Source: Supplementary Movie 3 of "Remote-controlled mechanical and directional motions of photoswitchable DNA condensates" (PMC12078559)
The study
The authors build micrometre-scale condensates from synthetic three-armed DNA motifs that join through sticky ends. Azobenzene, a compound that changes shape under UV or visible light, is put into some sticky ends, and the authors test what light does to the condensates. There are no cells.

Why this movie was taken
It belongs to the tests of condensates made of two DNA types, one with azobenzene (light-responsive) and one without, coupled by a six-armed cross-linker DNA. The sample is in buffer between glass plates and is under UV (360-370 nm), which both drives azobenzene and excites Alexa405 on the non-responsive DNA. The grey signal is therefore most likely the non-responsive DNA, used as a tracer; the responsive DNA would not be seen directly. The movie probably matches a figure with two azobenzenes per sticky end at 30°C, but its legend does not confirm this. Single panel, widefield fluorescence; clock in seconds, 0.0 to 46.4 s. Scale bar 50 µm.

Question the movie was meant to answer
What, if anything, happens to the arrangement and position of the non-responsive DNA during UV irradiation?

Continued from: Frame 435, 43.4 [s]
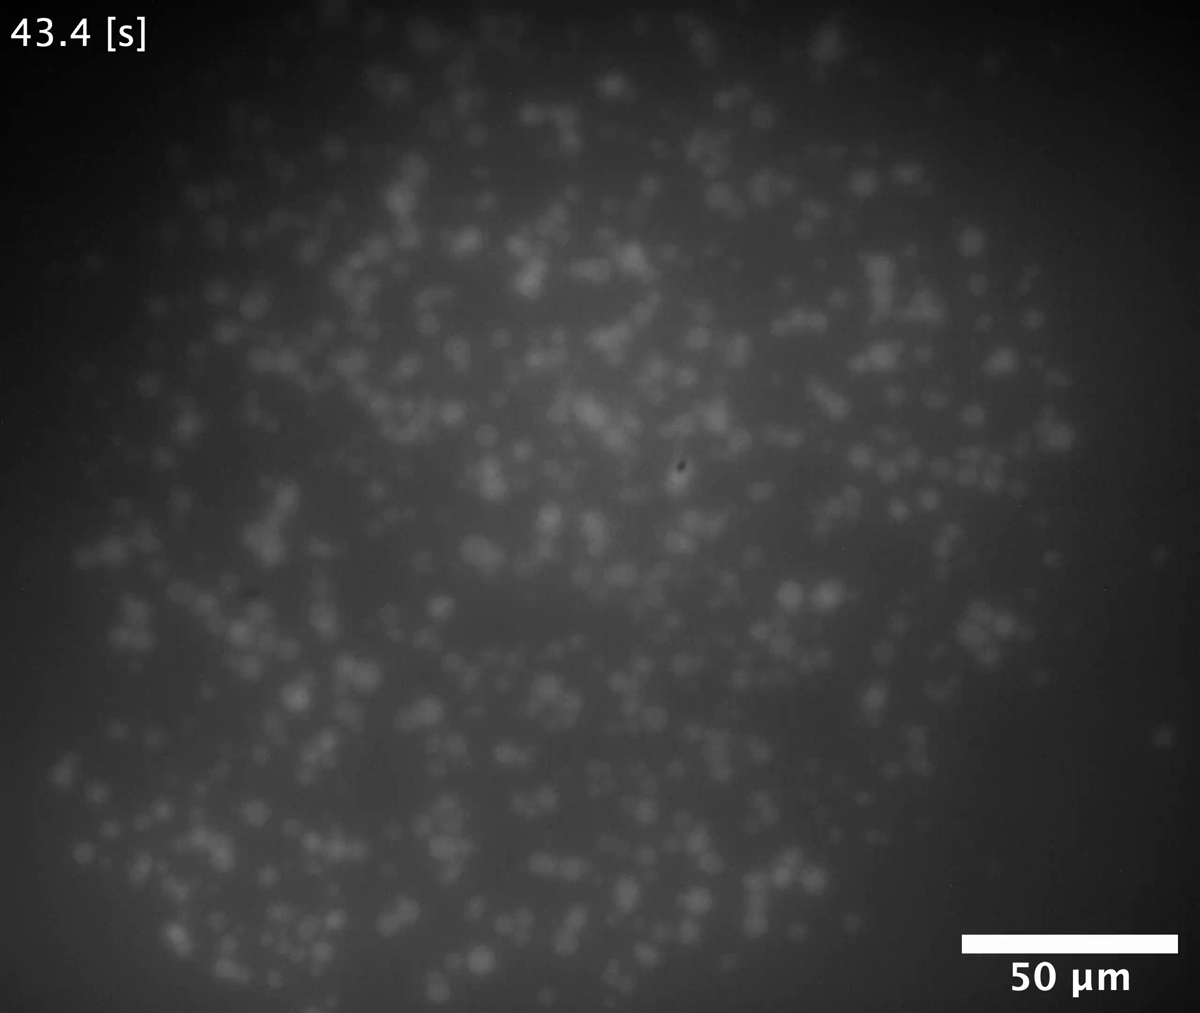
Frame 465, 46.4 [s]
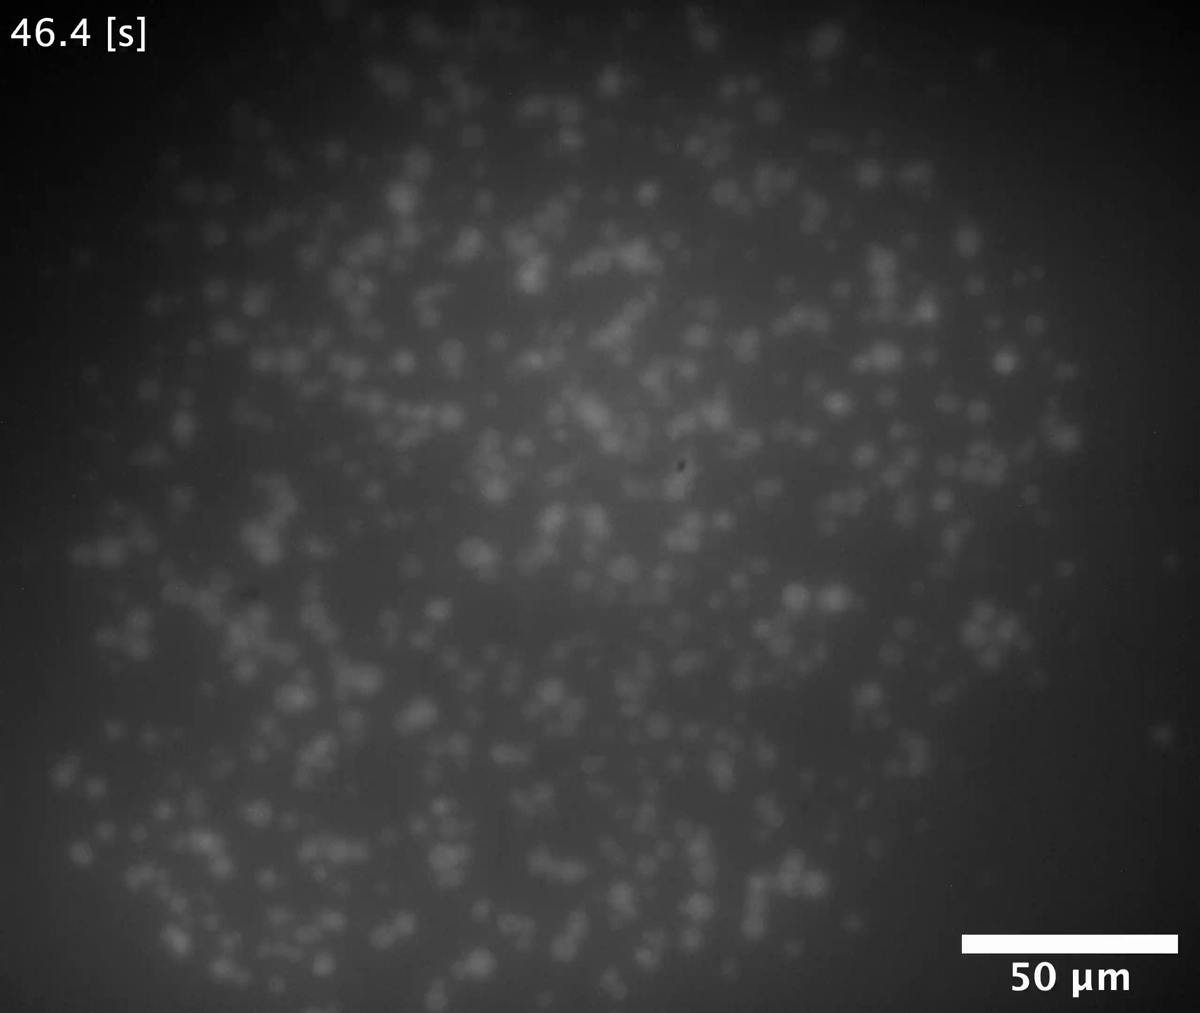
The coupled network is still creeping outward, slightly more slowly: most edge clumps advance only up to about 1.5 µm in 3 s (roughly 0.2-0.3 µm/s), with a small outward average on the upper, lower and both lateral flanks. This shared direction favours slow yielding over the complete stop I left open in the last note, although thermal jiggling accounts for much of each step. Core clumps show no consistent separation, so stretching of the centre has nearly ended, probably because little loosened responsive DNA remains there to flow out. The mid-flank pair moves outward about 1-1.5 µm together, still about 9 µm apart.

A few clumps brighten or fade in place, probably by moving through focus. Over the whole movie, non-responsive DNA changes from one assembly about 100 µm wide to separate clumps spread over about 230 µm. Compact clumps survive, so UV probably loosened mainly the responsive material between them. Without a UV-free or azobenzene-free control here, heating or flow cannot be excluded.

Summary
The material joins two DNA networks through a six-armed cross-linker: one with azobenzene sticky ends, unseen here, and one without, probably the visible tracer. UV is known to bend azobenzene and weaken base pairing, so the responsive network should loosen while the other holds.

At 0.0 s the non-responsive DNA formed one rough assembly, about 100 µm wide, of crowded clumps. By 0.2 s flank clumps had jumped 2-6 µm outward, and streaks at 0.0 s suggest motion had already begun. The body widened to about 125 µm by 2.8 s, 160 µm by 9.0 s, 210 µm by 27.8 s and 230 µm by 46.4 s, while edge speed fell from about 5 to 0.3 µm/s. From the first seconds the interior stretched proportionally faster than the outer zone (about 9% against 2% per second around 4 s, 1.2% against 0.4% around 31 s); by the last 3 s central stretching was no longer resolvable. Groups opened into smaller units, but compact clumps persisted. Softened responsive DNA probably flowed outward, carrying them.

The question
The non-responsive DNA was redistributed outward in all directions: one crowded assembly became separate clumps over roughly twice the width, without visible wholesale dissolution. The 0.0 and 0.2 s frames show the onset, 2.8 to 27.8 s the main spreading and 34.8 to 46.4 s the near-stall. Neighbours mostly stayed neighbours while gaps opened, and opposite edges separated, so drift or random diffusion alone cannot explain it.

The movie answers what happened to arrangement and position clearly, but why only partly. The responsive DNA is unseen, there is no true resting baseline, and no UV-free or azobenzene-free control excludes heating or flow. Two other movies of the paper help: in Movie 5, clumps move outward under UV and back inward once visible light is added, which favours photoswitching over heating; in Movie 4, listed as UV-induced collapse, another adhered condensate contracts instead, so UV light does not simply blow such material apart. Neither is known to share this sample's exact conditions. Clump contrast fell over the whole body between 35.4 and 37 s and then largely held, more like a focus shift than DNA loss, but focus changes and bleaching could still hide a slow loss.

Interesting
First, the slowing advance, with the interior stretching most throughout, could mean a viscous mound draining from its centre rather than swelling uniformly. I am moderately sure. Confocal stacks could test whether height falls while volume stays constant (flow) or volume grows (swelling); UV dose and temperature series would help separate heating.

Second, a faint speck off one flank moved out ahead of the clumps from the first seconds, one off the opposite flank followed from about 3-6 s as the edge neared it, and the side piece was pushed most where nearest the body until about 19 s. Unseen responsive DNA may extend past the visible edge, or displaced buffer may push. The motion is fairly certain, the cause is not. A far-red label on responsive DNA plus inert beads would distinguish them.

Third, clumps persisted in pairs and clusters without obvious fusion into larger round droplets. They may be gel-like, with some residual links, but defocus limits confidence. Photobleaching recovery within clumps, tweezers bringing two clumps together, and varying the cross-linker amount would test this.

